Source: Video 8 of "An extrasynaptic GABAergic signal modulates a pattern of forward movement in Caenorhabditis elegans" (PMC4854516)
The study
The authors ask how the GABAergic RME head motor neurons and the cholinergic SMD head motor neurons take part in head bending during forward movement, using laser ablation, mutants, calcium imaging and optogenetics.

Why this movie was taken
It is an acute optogenetic test in a freely moving adult. The transgenic worm expresses Arch, a light-driven proton pump used to inhibit neurons, in its GABAergic neurons, which include RME. It was raised with all-trans retinal and moves in 25-30% dextran between two glass slides, imaged in infrared dark field (worm bright, background dark). A tracking system aims a green laser (532 nm) at the head only, about the first 10% of body length. The targeted head region is marked with a shade and the tail with a circle. The head points down at the start. 'DLP ON' at upper left marks when the laser is on: one cycle, 5 s-34 s of the movie. The number at lower right appears to be a frame counter, not a time. No scale is given.

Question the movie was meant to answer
Does inhibiting RME with light change the worm's head bending during movement, and what happens when the light goes off?

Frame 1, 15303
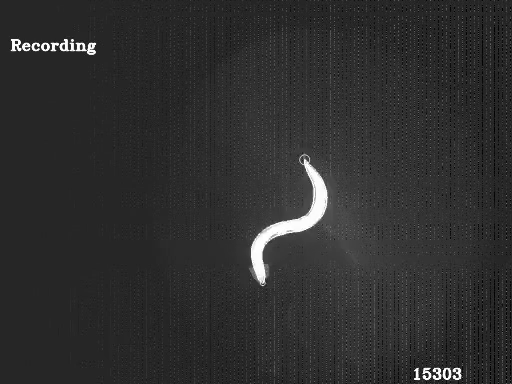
The worm crawls by sending dorsoventral bends from head to tail, as muscle shortens on one side and relaxes on the other. In the head, the cholinergic SMD neurons excite muscle, while the four GABAergic RME neurons inhibit it. Earlier ablation work found that worms without RME swing their heads too far, so RME probably helps limit each bend. Arch will test this acutely: under green light it pumps protons out of a neuron, hyperpolarizing it and so reducing GABA release. Arch is in the GABAergic neurons generally, but confining the light to the head should largely spare the D-type neurons that relax body muscle opposite each bend. Other GABAergic head cells, such as RIS and AVL, could still be affected.

Here the circuit is in its baseline state, since no "DLP ON" label is present and RME should be uninhibited. The body holds a smooth S of two opposite bends, consistent with muscle activity alternating along its length. The neck curves moderately into a fairly straight head tip, with no sharp overbend. A single posture cannot show direction of travel or swing amplitude, so the next frames must supply the baseline for comparison.

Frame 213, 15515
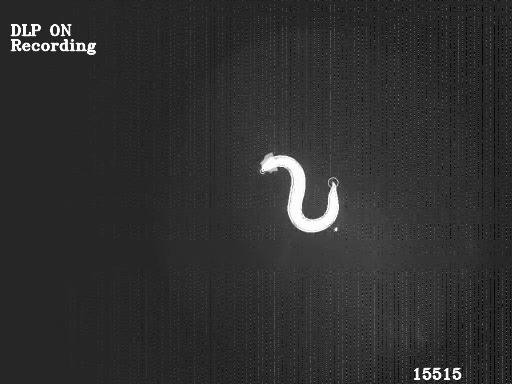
The worm now bends its head far more deeply, as expected if inhibiting RME removes a brake on head muscle. Before the light, it crawled forward past a stationary speck, its head completing a cycle about every 47 counts (roughly 1.5 s). Those swings were already growing, from about 85 to about 140 degrees of turn through the front half. The light comes on between 15455 and 15459, just as the head begins a new swing. That swing passes 220 degrees by 15479, and the nose reaches the worm's own rear body by 15491, closing a loop until about 15499. With less GABA, muscle shortening on one side probably goes further before it is checked. During the contact the aimed region slips off the head for about 8 counts, too briefly to matter much.

The rhythm survives: the head has since swung to the opposite side, and the deep bend now lies in the unlit rear half. In other work, stretch-sensitive B-type motor neurons couple bending from front to back (PMC8560089), which probably explains this spread. Because the swing started before the light and swings were already deepening, it could still be a spontaneous sharp turn or a reaction to light. Repeated deep swings and recovery after light-off are the better test.

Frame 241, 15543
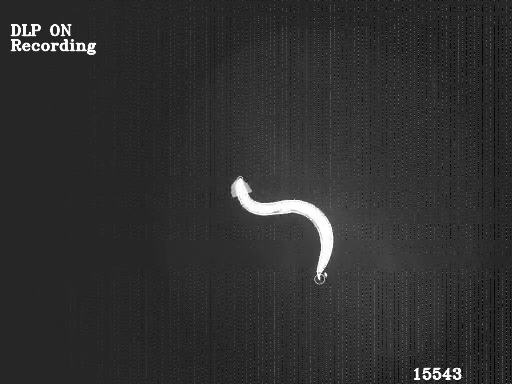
The worm keeps crawling forward under the laser, so inhibiting the GABAergic head neurons has not stopped the head rhythm or its transmission to the body. The deep bend left by the hook slides off the tail, while the bend behind the head moves into the midbody and rear, and the tail draws up to the stationary speck. This fits body motor circuits outside the lit zone still passing each bend backward.

At first the head keeps pointing to one side, then swings quickly to the other, the same side as the earlier hook. SMD neurons and muscle can therefore still alternate, perhaps with SMD activity switching between dorsal and ventral muscle as feedback from the bend builds up.

This new bend is deepening but is well short of a hook, and the swing before it was deep without curling back on the body. A sustained increase in head bending is therefore not yet established; this swing has still to reach its peak.

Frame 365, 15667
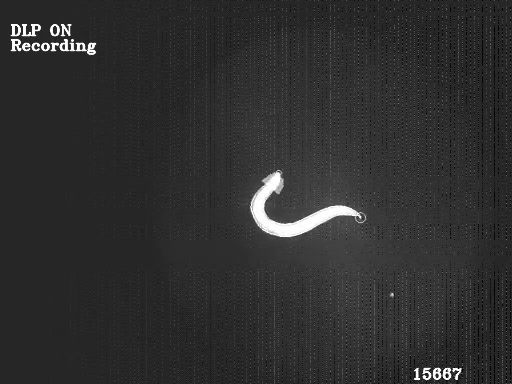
The head now overbends in both directions, which strengthens the case that inhibiting RME has weakened a limit on each swing. The bend that was still growing in the last note never became a hook, since it passes into the rear half as a shallow curve. After two more moderate swings, the head curls back toward the body on the side opposite the first hook, then swings across into another deep bend.

Spontaneous omega turns are usually ventral, so deep bends on both sides argue against a single such turn. RME cells innervate both dorsal and ventral head muscle, so losing their GABA could let SMD-driven contraction run further either way. The size still varies from swing to swing, so the effect is not fixed, and only light-off can test recovery.

The worm keeps moving away from the speck, and the opposite-side hook travels tailward as a broader arch, so the unlit body still propagates what the head generates.

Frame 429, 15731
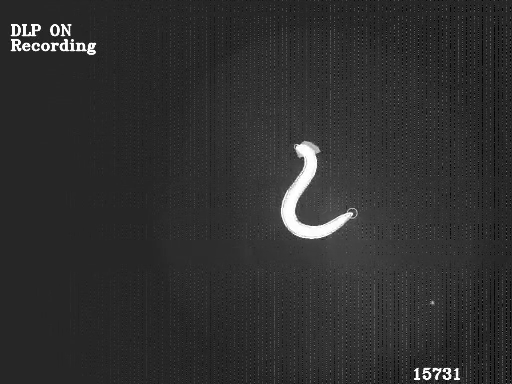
The head muscles again contract too far on one side while the light is on: after a swing the other way, the head curls until the front half forms a U and the nose points back alongside the rear body. This is the same side as the first hook, so overbending recurs rather than being a single startle. That fits weakened RME inhibition, with SMD excitation probably running longer before it is checked.

The intervening opposite swing is marked but does not fold back, and the head then partly straightens. The effect is therefore uneven, and the case for equal overbending on both sides is weaker in this interval. A turning bias or incomplete silencing could contribute.

Comparable head postures recur after about 50 counts, so the oscillator still cycles. The head has now reversed again while the U has moved into the rear half, showing intact transmission outside the lit zone. The worm keeps advancing, and the deep bend redirects it. Recovery remains untested.

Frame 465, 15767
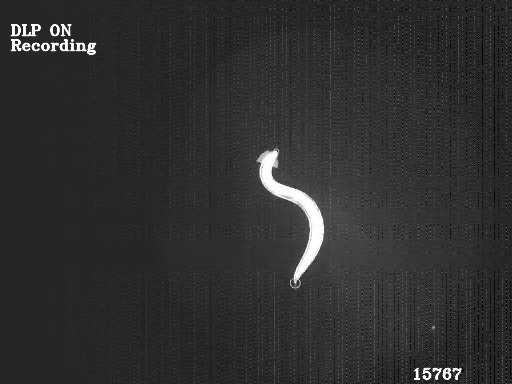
The head oscillator completes another reversal under the laser, and this time the swing stops short of a hook. Muscle on the side opposite the U-shaped bend shortens until the nose points sideways and slightly back, a turn of about 140 degrees through the front half by 15743. That only matches the deepest swing before the light, so silencing the GABAergic head neurons does not push every swing past its normal range. The head end then stays on that side and partly straightens before the tip flips quickly across, within a few counts of 15755. SMD drive has probably switched sides there, perhaps triggered by feedback from the bend.

The worm now curls its head toward the side of the first hook again; that bend is still growing, so its peak cannot yet be judged. The opposite swing was again shallower than the U, but by only about 20 degrees, so a turning bias or uneven silencing is possible rather than established.

The old U runs off the tail while the next bend moves from the neck into the rear half, and the tail follows round the curve. The unlit body thus still drives forward crawling. The laser remains on.

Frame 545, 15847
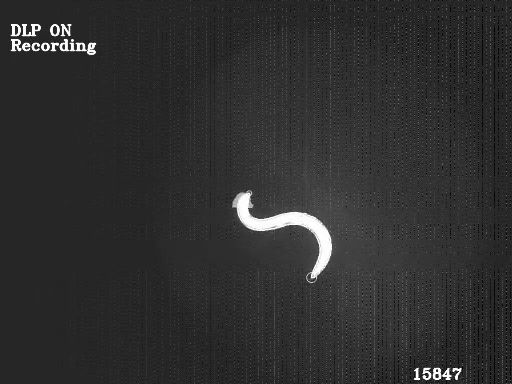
The head now overbends on the side opposite the first hook, so my leaning toward a fixed turning bias or one-sided silencing looks weaker. The bend still growing in the last note stopped near a right angle: by 15779 the head tip had straightened, and by 15795 it had swung across. It stays on that side and deepens by 15819, until the front half forms a U with the nose aimed back at the rear body. Prolonged SMD drive, poorly opposed while RME is silenced, could explain both the depth and the hold.

Comparable postures now recur about 80 counts apart, against roughly 50 earlier, so this deep bend probably delayed the next reversal. The switch still occurs: by 15835 the tip is turning the other way, and it now bends well past a right angle toward the first hook's side.

The U has meanwhile moved into the rear half, so the unlit body keeps propagating bends and the worm keeps crawling forward. With the laser still on, recovery is untested.

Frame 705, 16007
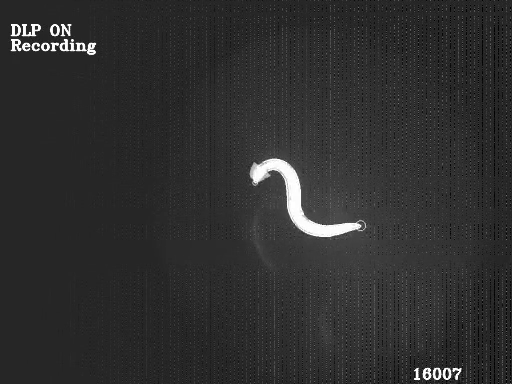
The head circuit keeps a steady rhythm while the laser stays on, and every swing goes past a right angle. The bend toward the first hook's side first deepens to almost 150 degrees at 15863, then moves to midbody as the nose flips the other way by 15875. The next swings reach about 125, 113 and 129 degrees on alternating sides (15891, 15915, 15951). The nearly straight necks at 15899 and 15927 are the moments of changeover between them. Around 15980 the head curls back over the neck on the first hook's side, to about 140 degrees, and by 16007 it bends deeply the opposite way.

Bends toward one side now peak every 64 counts (about 2.1 s), against about 47 before the light. The rhythm is therefore even but slower. SMD alternation remains probable, while weakened RME inhibition may let each contraction run further and longer before feedback reverses it. Slower SMD switching could also be the cause, giving muscle more time to shorten.

The hook broadens as it passes into the rear half, so the unlit body still propagates forward-crawling waves. Recovery remains untested.

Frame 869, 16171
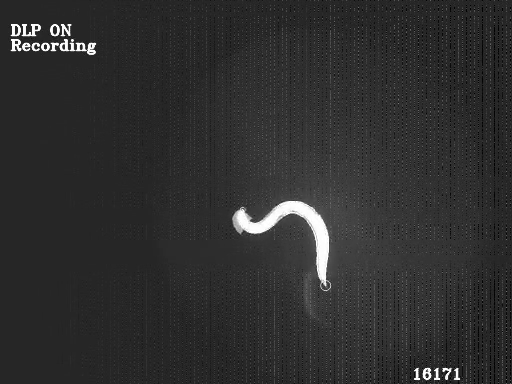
The head overbends on both sides again late in the illumination, so weakened RME inhibition is probably still in force rather than wearing off. First come two milder swings, about 106 degrees toward the first hook's side at 16043 and about 114 the opposite way at 16079, both within the range seen before the light. Then muscle on the first hook's side folds the head back through about 165 degrees by 16111, and the next swing folds the front into a U of about 170 degrees the other way by 16143. Two successive folds on opposite sides fit a lost brake on both dorsal and ventral head muscle better than a one-sided turn. Depth still varies under constant light, perhaps with SMD drive or sensory feedback.

The full cycle takes about 57 counts through the milder pair but about 79 through the deep pair. Deep bends and late reversal thus go together, perhaps because poorly opposed SMD-driven contraction takes longer to reverse. Even so, the head is bending back toward the first hook's side by 16171. The U has reached midbody as a broader arch, so the unlit body still propagates forward-crawling waves. Recovery remains untested.

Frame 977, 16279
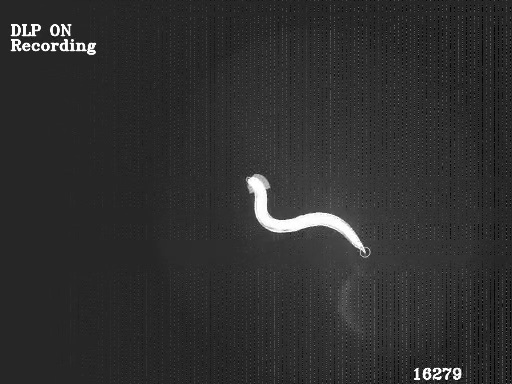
The head muscles still overbend late in the light period, so Arch is probably still reducing RME output. The bend growing toward the first hook's side turns the front half through about 135 degrees by 16183, with nearly all of the curve packed into the head and neck. By 16203 the nose tip has flipped across, and by 16223 the head has curled into a hook of almost 160 degrees the opposite way, with the nose turned back beneath the neck. The head then unfolds and reverses, again reaching about 135 degrees toward the first hook's side by 16263, and the tip begins flipping by 16279.

The neck bend is now uniformly strong on both sides, and each cycle takes about 80 counts (2.6 s), against 64 around 15950 and about 47 before the light. The oscillator has therefore slowed as the illumination goes on. Weakened RME inhibition could let each contraction run longer, though slower SMD switching could itself cause the depth by giving muscle longer to contract.

The hook opens into a broad arch as it travels through midbody and into the rear half, so the unlit motor circuits still relay forward-crawling waves at reduced curvature. Recovery remains untested.

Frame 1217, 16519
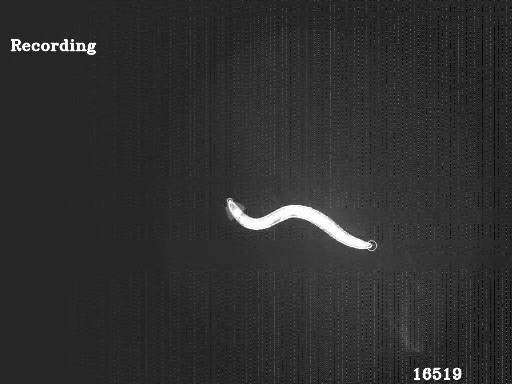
The head swings return to moderate depth within about 100 counts (3 s) of light-off, as expected if Arch stops pumping and RME can again release GABA to limit SMD-driven contraction. The last full lit swing turns about 150 degrees opposite the first hook at 16311. The next starts in the light and peaks at about 130 degrees as the label disappears, between 16335 and 16339. One more deep, drawn-out bend follows, about 140 degrees at 16407, so recovery is not instant. The swings then fall to about 80-105 degrees, and by 16519 the neck curves moderately toward the first hook's side, much like baseline. In other worms with Arch in all neurons, recovery after 30 s of light was often delayed but complete within 15 s (PMC3357435).

The cycle spanning light-off is the slowest so far, about 106 counts, before shortening to about 70. Residual silencing might explain this lag.

No hook is seen after light-off, and waves run from head to tail throughout. During the light the head and neck bent more strongly than before it, while the rear half kept its earlier curvature. GABAergic inhibition in the head therefore probably sets local swing depth rather than generating the rhythm. Whether RME alone is responsible remains untested here.

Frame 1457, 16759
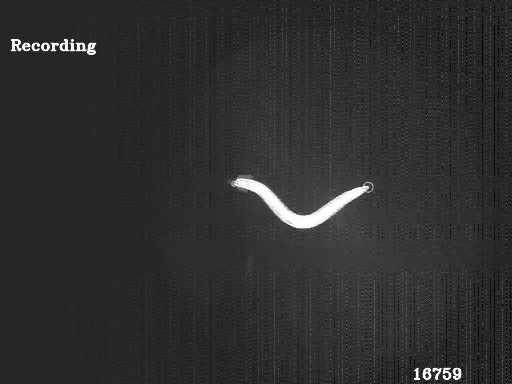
The head muscles still alternate without overfolding well after light-off, strengthening the case that RME's brake on SMD-driven contraction has returned as Arch stopped pumping. Most swings turn the front half through about 100-120 degrees. The deepest, about 136 degrees toward the first hook's side at 16643 and about 141 the opposite way at 16671, match the deepest swings before the light. None becomes a hook or U, and the head is only gently curved by 16759. The head has now gone about 420 counts without a fold after light-off, longer than the longest such stretch under the laser (nearly 300).

The rhythm has also recovered. Each cycle takes about 46-59 counts (around 1.8 s), close to the pace before the light and well below the 80 or more at the end of illumination. The slowing was therefore reversible, like the overbending, which fits a common cause in the silenced head neurons.

Each bend travels from the neck to the tail, and a faint background mark drops behind the tail between 16519 and 16559. The worm is thus crawling forward, with the body circuits relaying what the head makes.

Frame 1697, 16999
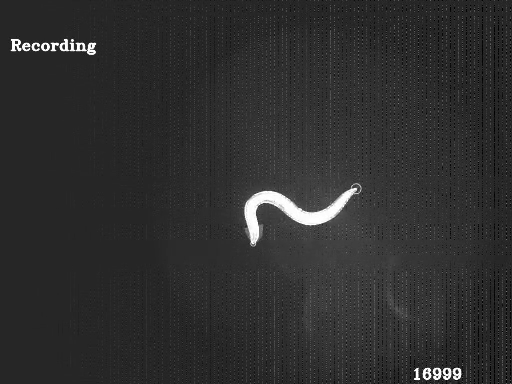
The head circuit keeps alternating without folding the worm into a hook or U, so the recovery now spans about 660 counts (22 s) without the label. Head muscle still shortens strongly at times: the neck bends well past a right angle toward the same side at 16879, 16931 and 16995 (about 127, 138 and 144 degrees), with a somewhat shallower opposite bend at 16963. These deeper swings come late in the interval, whereas others reach only about 80-100 degrees. RME's restored GABA release therefore probably trims the extremes rather than making every swing gentle, while SMD presumably still drives each side.

The worm is crawling forward: bends run from neck to tail, and the faint background mark drifts steadily past the worm toward the tail side, by nearly a body length.

Cycles take 47-63 counts, so swing timing varies even without light. That weakens any strict link between a single slow cycle and RME silencing, although none here is as slow as the roughly 80-count cycles at the end of the light period.

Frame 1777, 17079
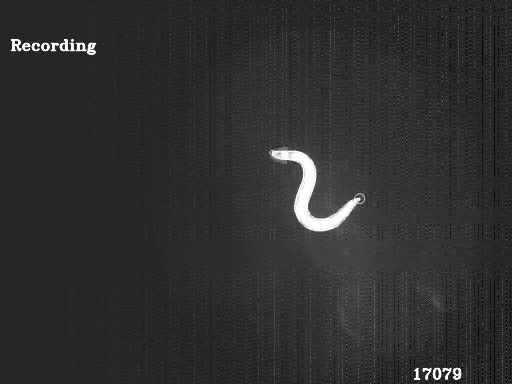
The worm now makes a deep hook with the laser off, so restored RME output does not prevent overbending. After the tip reverses at 17011, head muscle on the side opposite the 16999 bend keeps shortening. By 17043 the head has turned through about 220 degrees, with the nose pointing tailward beside its own body. That is as deep as the first hook under the laser, and on the same side. It comes about 700 counts (23 s) after light-off. In other work, worms with Arch in their neurons moved again within 15 s of a 30 s exposure (PMC3357435), so lingering inhibition is an unlikely cause. A spontaneous sharp turn, usually ventral in other work (PMC5030097), is more plausible, perhaps from prolonged one-sided SMD drive that overrides RME's brake. The effect of silencing RME may therefore be more frequent overbending, not the ability to hook at all.

The head straightens and reverses by 17067, then bends about a right angle the other way by 17079. That makes this cycle 80 counts or slightly longer, linking deep bends to late reversal even without light. The hook opens into a U in the rear half, directly showing the tailward wave of forward crawling and redirecting the worm.

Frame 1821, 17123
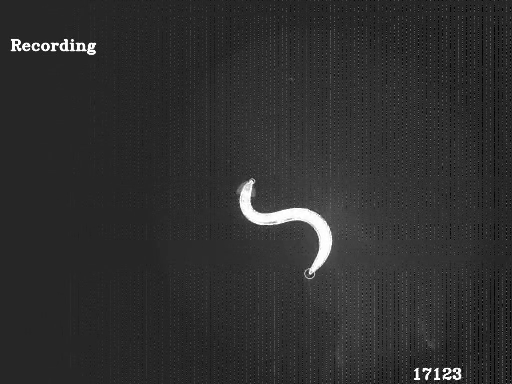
The head oscillator resumes alternation after the unlit hook, so the hook did not halt or reverse the worm. The bend seen at 17079 deepens well past a right angle by 17103 without folding back on the body. The nose tip then flips between 17103 and 17107, probably as SMD drive switches sides, and muscle on the earlier hook's side shortens through 17123. This bend is now past a right angle, about 120 degrees, and its peak cannot yet be judged.

The neck took about 45 counts from one reversal to the next during the hook, and about 49 for the swing that followed, against about 29 for typical swings earlier in the dark. Two strong bends in a row thus reversed late with RME presumably active, so the link between depth and timing may belong to the oscillator itself.

The old U runs off the tail while the neck bend travels into the rear half, confirming forward crawling. RME inhibition probably makes overbending more likely, but one cycle with an unlit hook cannot prove it.

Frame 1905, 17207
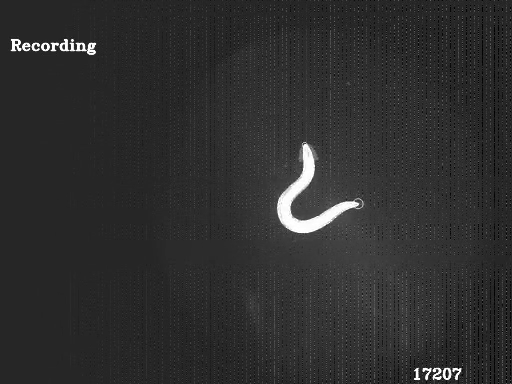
The worm overbends again in the dark, so the earlier unlit hook was not an isolated event. The bend growing at 17123 ends without a hook: by 17135 the head has straightened, and by 17151 it bends past a right angle the other way. The tip flips back by 17167, and head muscle on the earlier unlit hook's side keeps shortening until, at 17191, the front half forms a U of almost 180 degrees with the nose pointing tailward.

This is over 800 counts after light-off, about as long as the laser was on, so leftover Arch inhibition is unlikely. Both unlit folds lie on one side, which is also the side of the first lit hook, suggesting a turning bias, perhaps stronger SMD drive there; under light, folds occurred on both sides.

The neck reverses about 35 counts after this bend began, so the U delays switching little. As the U moves rearward in forward crawling, it redirects the worm. These dark folds weaken the case that RME silencing alone caused the lit hooks.

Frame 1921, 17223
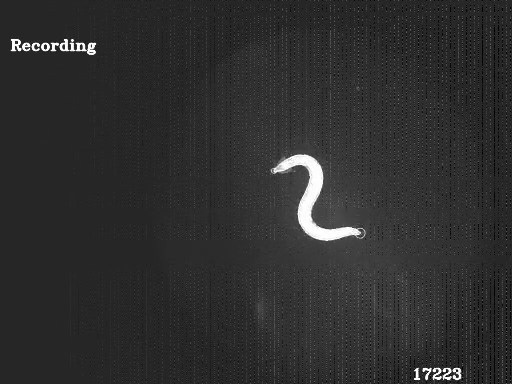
The head muscles on the side opposite the recent U now contract steadily, so the unlit oscillator has switched over fully after its deep bend. Between 17207 and 17223 the head sweeps round at a fairly even rate, without the hold seen before some earlier flips, until the neck bends well past a right angle and the nose starts to point tailward. Such a smooth swing suggests continuous SMD drive to one side, with muscle on the other side relaxing, perhaps aided by RME. The bend is still deepening, so RME's limit on this swing cannot yet be judged. A fold here would weaken the turning bias I inferred from two same-sided dark folds.

The old U opens and shifts closer to the tail, which follows round the curve. This fits forward crawling, with body motor circuits outside the head relaying the bend backward. With "DLP ON" still absent, the swing adds to the evidence that marked head bending does not require RME silencing.

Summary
The worm crawls by alternating contraction of dorsal and ventral head muscle, which SMD neurons excite and RME neurons inhibit; body motor circuits then pass each bend tailward. Before the laser (15303-15455) swings turned the front half about 85-140 degrees, already growing, in cycles of about 47 counts (1.5 s). The light came on by 15459, and the first swing passed 220 degrees, bringing the nose against the worm's own rear body. Folds then recurred on both sides, around 15627, 15663, 15715, 15823, 16111, 16143, 16223 and 16311, mixed with ordinary swings. The rhythm never stopped but slowed, to about 64 counts near 15950 and 80 or more by 16250. The light went off at 16335-16339. One more deep, slow bend followed (16407), then swings fell to about 75-145 degrees and cycles to 45-65 counts until 16999. A hook at 17043 and a U at 17191 came too late for lingering Arch inhibition to be likely. Bends ran rearward throughout. RME probably limits swing depth rather than generating the rhythm.

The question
Largely yes, with limits. While the head is lit, the worm overbends more often and keeps crawling forward. About nine of 26 lit swings turned 150 degrees or more, against none of six before and two of 27 after. The average bend across the head and neck rose from about 69 to 94 degrees, and fell to about 73 between 16436 and 17014. The rear half kept its usual curvature, so the effect is local to the lit region, as expected if silencing RME releases a brake on head muscle. Recovery took about 100 counts (3 s). In the study's companion movie, exciting RME with light does the opposite, making swings shallower. However, the baseline was short and already rising, the first coil began just before the light, and the dark folds show that overbending does not require light. One worm and one cycle, without a no-retinal control, cannot exclude a light response or other GABAergic head neurons.

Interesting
First, the head oscillator slows during the light and recovers after it, and deeper swings last longer, both lit and dark. RME may help end each contraction, or slow SMD switching may allow deeper bends. I am fairly sure of the slowing in this worm, not of its cause. Imaging SMD calcium while silencing RME would test this, as would altering fluid viscosity.

Second, head curvature rises under light while rear-body curvature does not, so hooks open into broader arches as they travel. The body may limit the curvature it relays, through its own inhibition or mechanics. Confidence is high for the pattern, low for the cause. Measuring curvature along the body while silencing D-type neurons would help.

Third, both dark folds lie on the side of the first lit hook, whereas lit folds occur on both sides. The dark folds could be spontaneous turns, which are usually ventral in other work (PMC5030097); the companion movie also has one deep fold in the dark. The first lit hook might be one too. Confidence is low with so few events. Scoring folds against the vulva's position in many worms, with no-retinal controls, would test it.

